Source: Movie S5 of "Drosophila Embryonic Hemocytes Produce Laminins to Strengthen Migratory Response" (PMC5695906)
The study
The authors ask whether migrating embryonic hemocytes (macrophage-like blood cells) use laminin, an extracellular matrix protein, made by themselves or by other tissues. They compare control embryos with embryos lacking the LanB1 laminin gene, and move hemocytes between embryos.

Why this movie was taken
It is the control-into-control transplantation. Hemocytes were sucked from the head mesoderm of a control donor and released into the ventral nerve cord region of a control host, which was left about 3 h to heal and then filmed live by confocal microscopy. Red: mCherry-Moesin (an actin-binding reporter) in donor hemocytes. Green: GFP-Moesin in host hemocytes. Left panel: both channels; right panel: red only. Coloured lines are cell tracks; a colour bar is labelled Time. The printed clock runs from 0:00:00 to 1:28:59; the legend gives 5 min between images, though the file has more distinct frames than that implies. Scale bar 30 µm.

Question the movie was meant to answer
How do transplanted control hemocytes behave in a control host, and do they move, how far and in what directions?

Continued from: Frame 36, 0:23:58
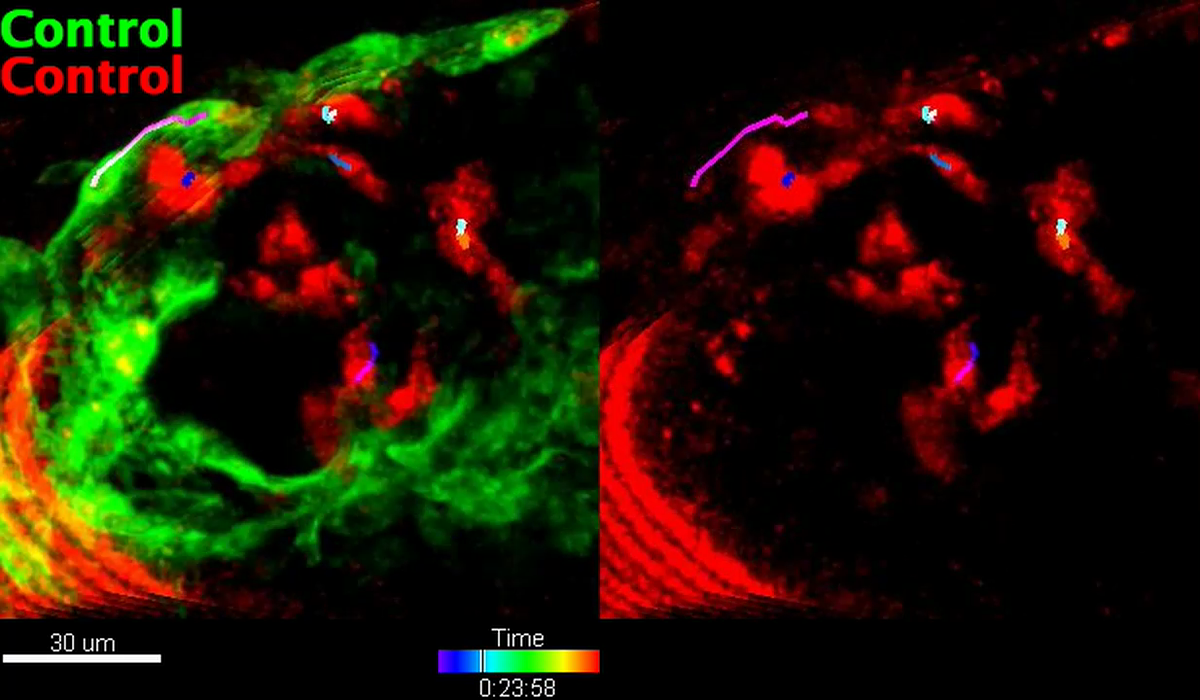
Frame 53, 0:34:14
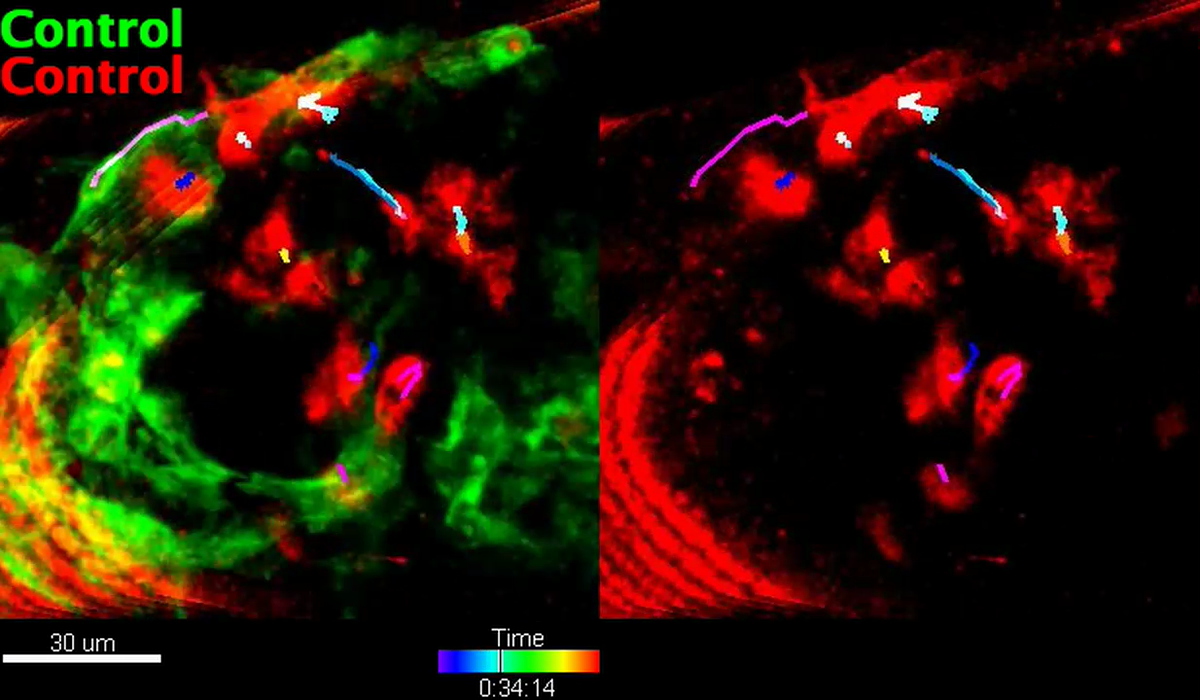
The second donor mover is now migrating properly. It travels about 15 µm through the interior, away from the host-lined margin, in one nearly straight direction, and slows from roughly 2 to 1 µm/min as it comes up against another donor. Donor hemocytes can therefore move without following the margin, which weakens margin confinement as the only guide. The slowing may reflect contact, but no reversal is seen yet.

At the margin, a compact donor cell sits apart from the large, still stationary neighbour, so the "broad process" I described was probably a separate cell. It first condensed with an arm reaching the end of the lost track, about 9 µm away, so it may be the first mover drawn together again. The donor next to it advances about 5 µm toward it, and their mCherry-Moesin signals join.

In the lower group, one donor stretches, then contracts into an oval with dark voids, possibly phagocytic vacuoles. A dim donor at the edge of the host band shifts about 4 µm into it.

Host hemocytes break that band, form a frilled lobe, then restore a thin bridge. The central donors stay put.

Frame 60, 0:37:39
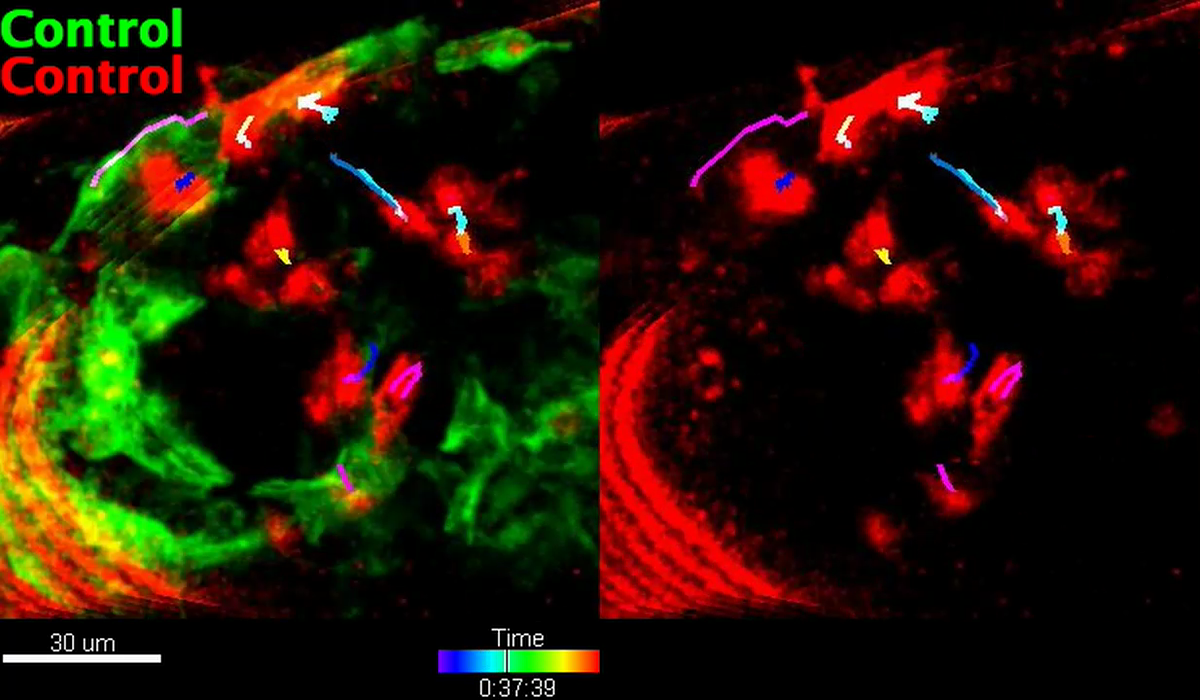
The interior donor hemocyte stops translocating when it meets its neighbour: its track does not lengthen after the fast run, and its mCherry-Moesin body stretches across the remaining space until the two signals touch. The neighbour pulls in its far lobe at the same time. In other work, two migrating hemocytes whose lamellae meet repel within minutes, but no repulsion follows when one runs into a static cell or touches another's rear [PMC4398973]. This neighbour had barely travelled, so the lack of recoil is not unusual.

At the margin, the compact donor, nearly still until now, advances about 4 µm toward the donor that had approached it, so their association is now mutual. The vacuolated oval donor stretches a tail into the host cells below, and its dark voids narrow, so some may have been gaps between actin-rich folds rather than vacuoles.

The host hemocytes' restored bridge breaks within this step, leaving two tapered, fibrous ends facing a gap of about 3 µm, as expected if actomyosin tension outlasts a weak contact. A host cell farther along the margin also separates, extending a fine process away from its neighbours.

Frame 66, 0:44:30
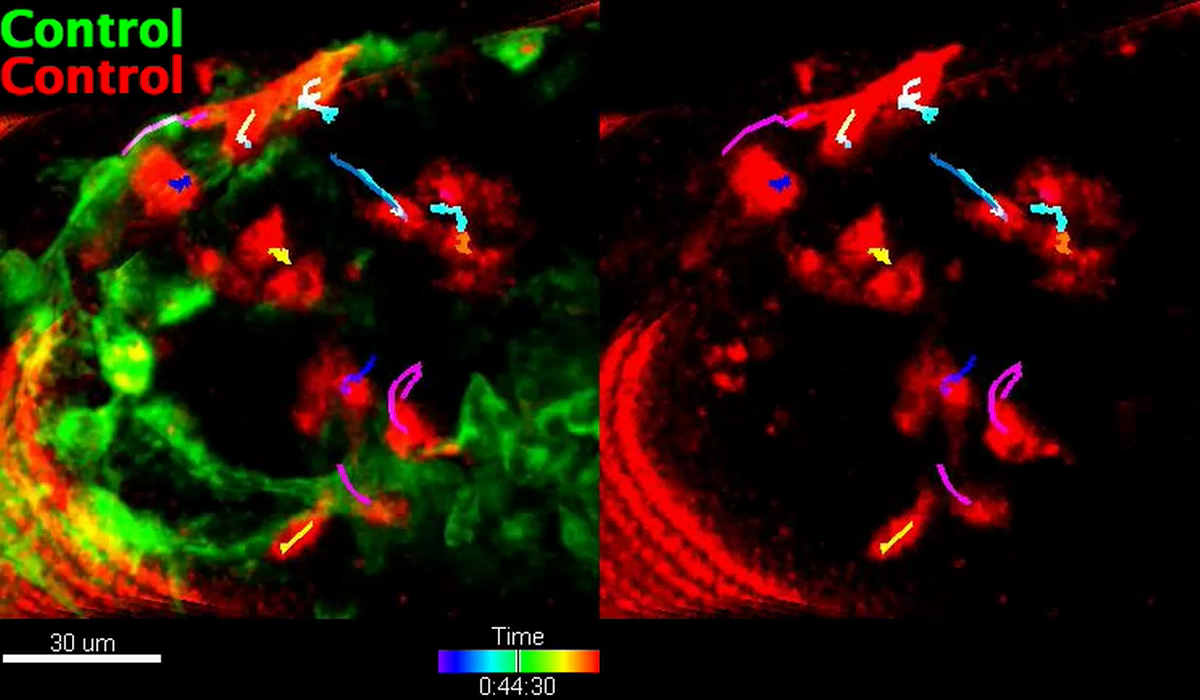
More donor hemocytes have now switched from sitting still to migrating, and they head in different directions. In the lower group, the vacuolated donor crawls about 8 µm toward the host cells, faster in the first half, rounding around a dark void and then extending a pointed process outward. The lowest donor stretches along its track toward the host band and another donor: its front advances fast while its mCherry-Moesin body centre moves only about 3 µm, so protrusion is leading the body. Different headings suggest local cues or contacts rather than one shared gradient.

The interior runner still does not recoil. The neighbouring donor signal spreads and one of its tracks lengthens about 4 µm toward the runner, so their contact is growing rather than parting, perhaps because they adhere.

Host hemocytes re-form the broken bridge, so that gap was temporary. The marginal host cell rounds up with the donor spots still inside its outline, strengthening the phagosome reading. The first mover's track is shorter only because its oldest part is no longer drawn.

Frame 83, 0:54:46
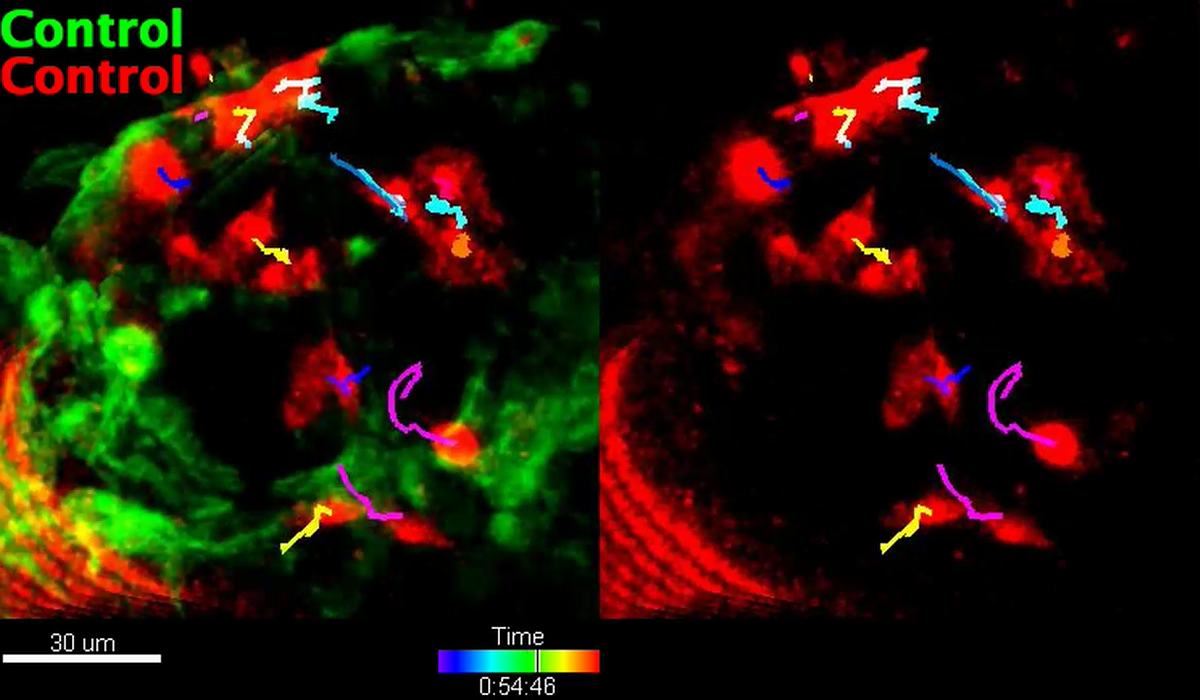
The donor hemocytes near the lower host cells keep migrating in bursts. The vacuolated donor's body moves about 8 µm into the space its pointed process had reached, nearly all in one 3.4 min step, then rounds up against host cells. Its mCherry-Moesin process was therefore a leading protrusion, probably followed by actomyosin contraction at the rear. The lowest donor advances about 5 µm toward its neighbour as that cell moves about 7 µm away, so following occurs without a lasting block.

Formerly settled cells now shift about 3 µm, including a central donor and the large marginal donor. The interior runner slips back 3-4 µm along its own path, a slow withdrawal that tempers my case against contact repulsion.

Host hemocytes lose the bridge again: its arms first contract into a star below the rounded cell, then spread as a fibrous GFP-Moesin sheet that still stops short of the other side. Farther along the margin, separated host cells rejoin. The rounded cell's donor spots merge and fade, consistent with phagosomal digestion, though a depth change is possible.

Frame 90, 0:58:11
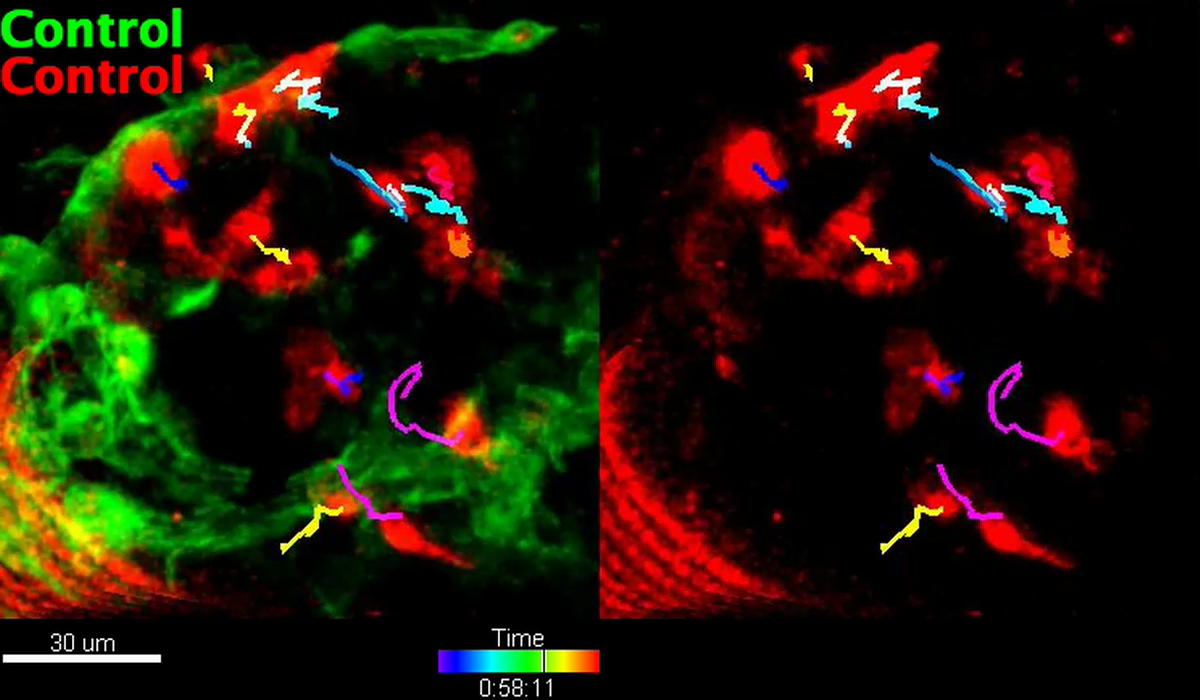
The donor hemocyte that had rounded up against the host cells is repolarising. Its mCherry-Moesin body shifts about 3 µm and becomes irregular, with a narrow process extending on the side away from the space it left. Contact with host cells paused its translocation without stopping its protrusion. Just below, the lowest donor's neighbour stretches into a long wedge whose tip advances about 5 µm. Its track does not lengthen, so extension is probably preceding body movement, as in the earlier bursts.

The runner's neighbour now looks like several associated donors, with an upper rounded lobe separating from a lower one. The runner backs off another 2 µm along its outward path, but one neighbour track lengthens 5-6 µm after it, so part of the cluster follows and contact is kept.

Host hemocytes spread a fibrous GFP-Moesin sheet beneath the lower donors. The bridge along the dark space stays open by about 6 µm; only a dim strand below it joins the two sides. The rounded marginal cell opens into a frilled, void-filled shape. A compact donor spot is visible there again, so I read its earlier fading too readily as digestion; a depth change is at least as likely.

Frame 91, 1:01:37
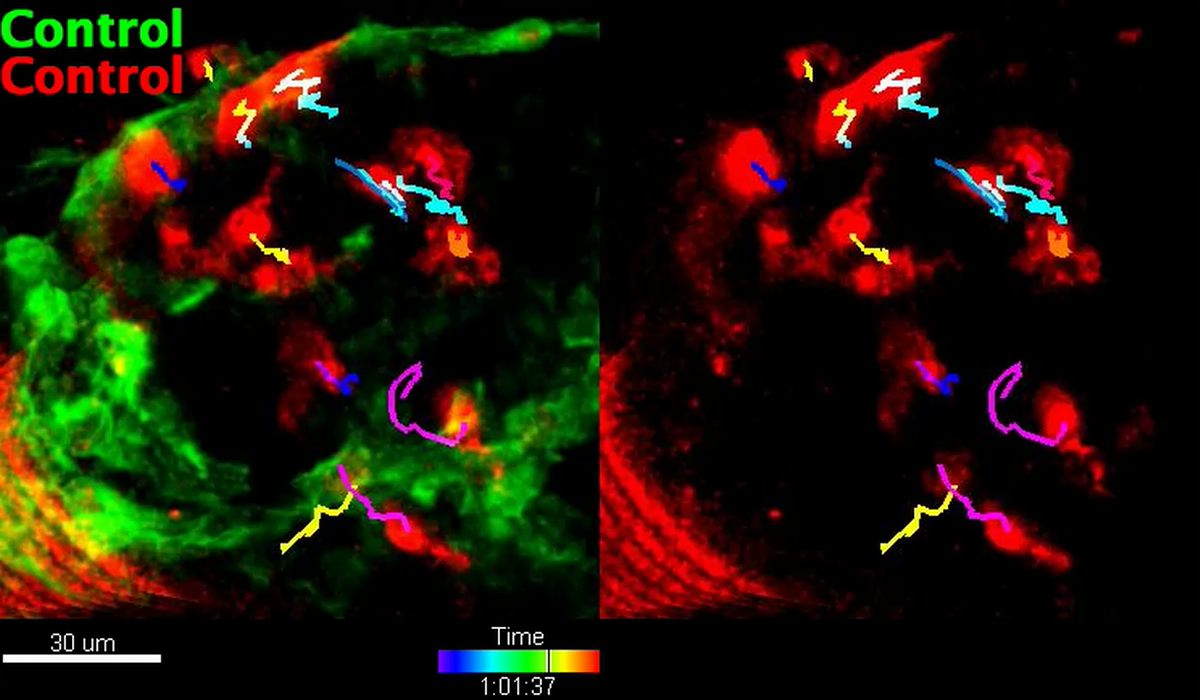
The lower donor hemocytes' bodies are catching up with their protrusions, as the last step suggested. The wedge-shaped cell's tracked position moves about 3 µm toward its tip while the tip holds or shortens slightly, consistent with an anchored front and contraction behind it. The lowest donor moves about 4 µm into the host sheet, where its signal becomes diffuse and overlaps GFP-Moesin. It has probably flattened or gone under host cells, though a depth change is possible. The vacuolated donor shifts only about 2 µm but sends a thin, beaded process about 5 µm farther along the host sheet.

In the interior, the donors that had met are moving apart. The runner backs off another 2-3 µm, now about 9 µm short of its farthest point, and the upper lobe of its neighbours moves about 3 µm toward the margin, leaving the lower lobe ruffled around dark voids. The dim donor below the central group also splits into two lobes. A central donor rounds around a void as its upward process thins, while its partner extends a new process toward a small host cell, which reaches back. Donor-host contacts therefore still form after an hour.

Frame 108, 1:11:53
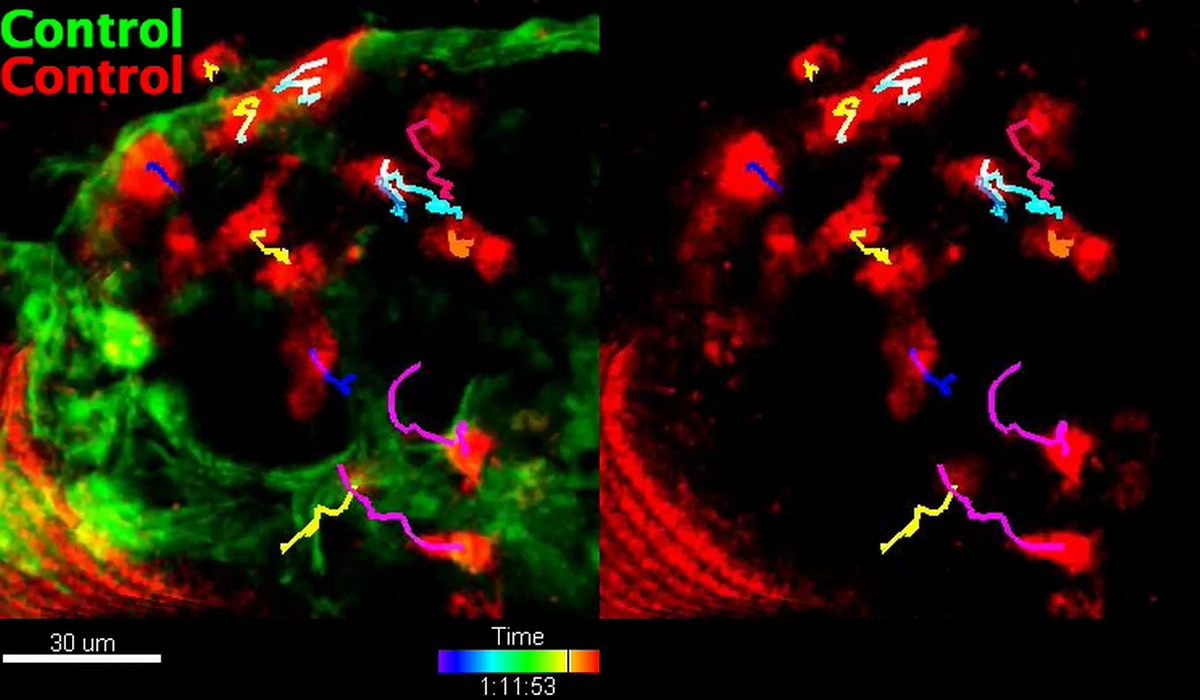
The interior donor hemocytes are now dispersing from their cluster. The upper lobe of the runner's neighbours detaches as a rounded cell and migrates about 8 µm toward the margin. The runner slips back another 2-3 µm along its outward path, so the two end about 16 µm apart, and the lower lobe draws out into a separate two-lobed body. My earlier doubt about contact repulsion therefore looks too strong: donors may touch for tens of minutes before parting, though random motility could also separate them.

Near the host cells, the wedge-shaped donor moves its tracked position about 11 µm, its body advancing 2.5-3.5 µm in each 3.4 min step. Its mCherry-Moesin signal is now broad at the front with a tapered rear, the reverse of its earlier pointed-tip shape. The vacuolated donor first pulls its body into its process, then stalls as a compact triangle. The lowest donor's track does not lengthen.

The central partner withdraws its process, leaving a small donor-positive spot beside the little host cell, perhaps a fragment. Host hemocytes re-form the bridge as a fibrous GFP-Moesin arc around the dark interior space, after about 20 min open; its smooth curve would fit tension. The marginal host cell rounds up.

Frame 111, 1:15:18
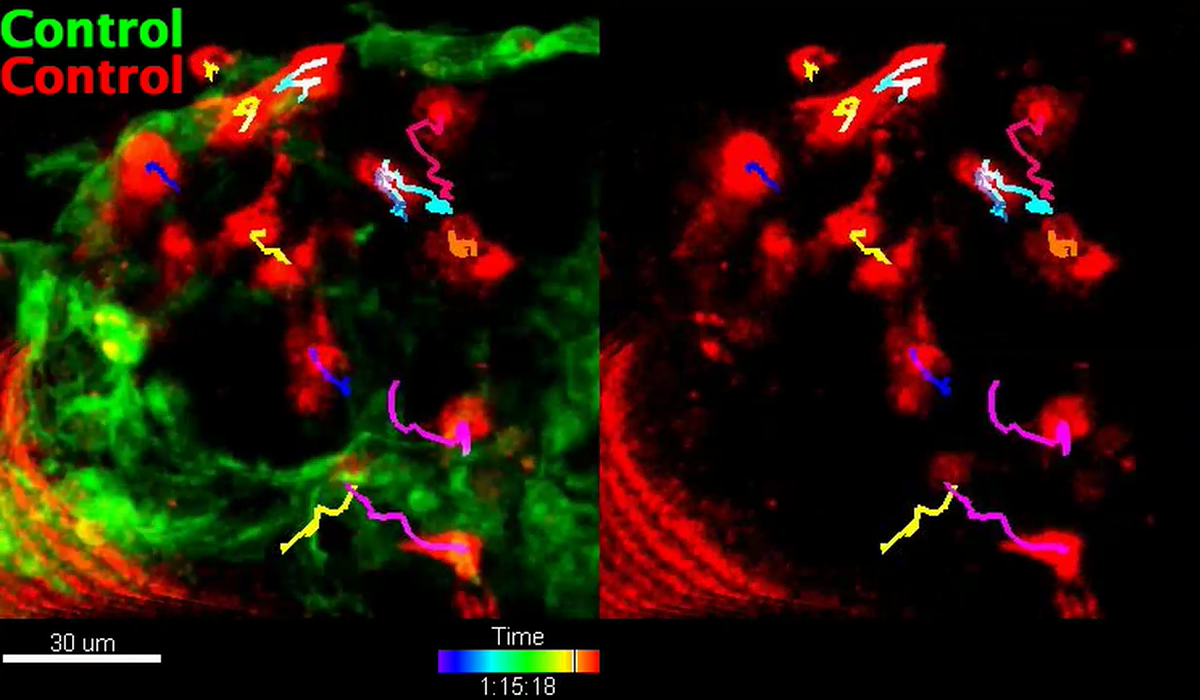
The donor hemocytes mostly reshape and pull back in this step rather than advancing, and the visible tracks barely lengthen. The vacuolated donor changes from a triangle to a rounded body whose centre shifts about 6 µm back from its pointed end, while the wedge-shaped donor's broad front retracts about 2 µm. These cells probably lost adhesion at their fronts and contracted. The joined pair of donors at the margin likewise withdraws its tip from the host band, opening a gap, so even a contact lasting many minutes can be released.

Protrusion continues elsewhere: the upper central donor extends its thin, beaded mCherry-Moesin process about 5-6 µm farther toward the marginal donors. The donor-positive spot beside the small host cell is gone, perhaps lost from the imaged depth or withdrawn, which leaves the fragment reading unproven.

Host hemocytes spread new GFP-Moesin-rich signal beyond the lower donors and thicken the arc around the dark space, so the rebuilt bridge is gaining actin. The donor spots inside the rounded marginal cell are bright and compact, further weakening my earlier digestion reading.

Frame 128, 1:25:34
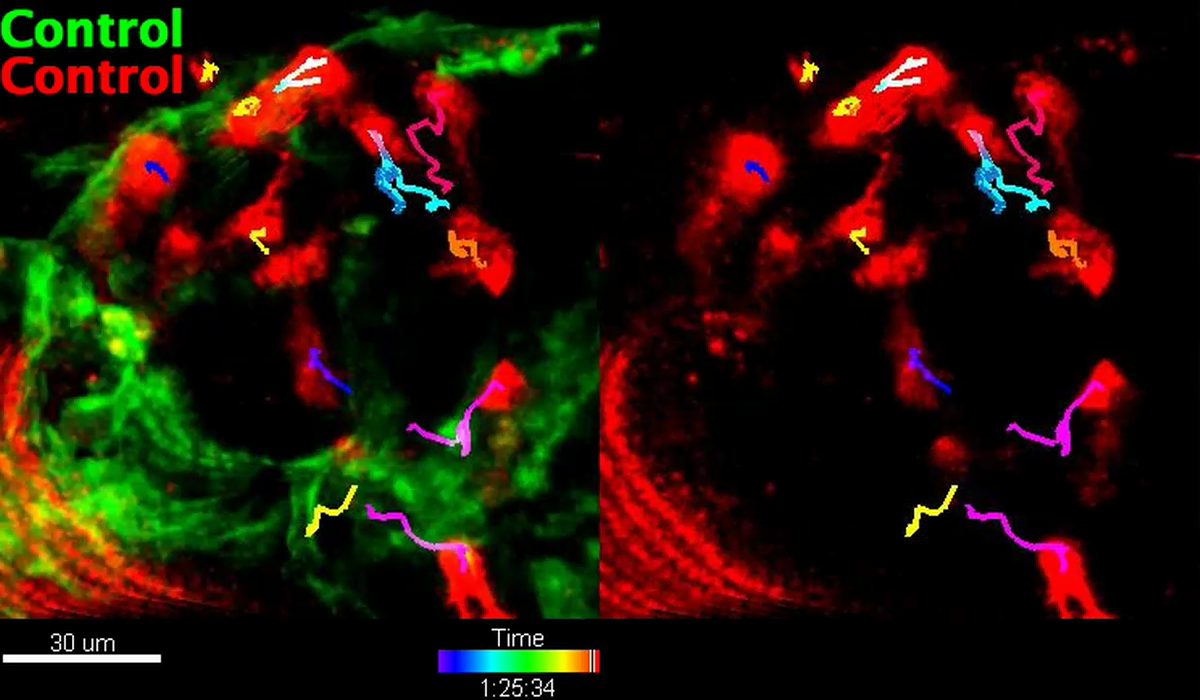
The donor hemocytes resume migration, and two change heading. The vacuolated donor turns away from the host sheet, its track bending sharply. It covers about 7 µm in the first 3.4 min and another 3-4 µm in the next step, then stops as a compact body. Last step's pull-back, which I read as lost front adhesion, was probably the start of this repolarisation.

The interior runner first extends a process toward the joined marginal donors, then follows it, its body moving about 4 and then 5 µm in the last two steps. Its return suggests no fixed directional cue, though leaving its neighbours also fits delayed contact repulsion. A faint mCherry-Moesin strand now links the two neighbours it left, so their separation is not clean.

The wedge-shaped donor loses its tapered rear and spreads two prongs away from it, with little track gain. The joined marginal donors swap their pointed tip for a rounded lobe and show parallel ribs along one edge. These could be actin bundles in a spread lamella, but similar stripes cross neighbouring host cells at the same angle, so stacking of optical slices may make them. Host hemocytes stay spread while the bridge along the dark space thins.

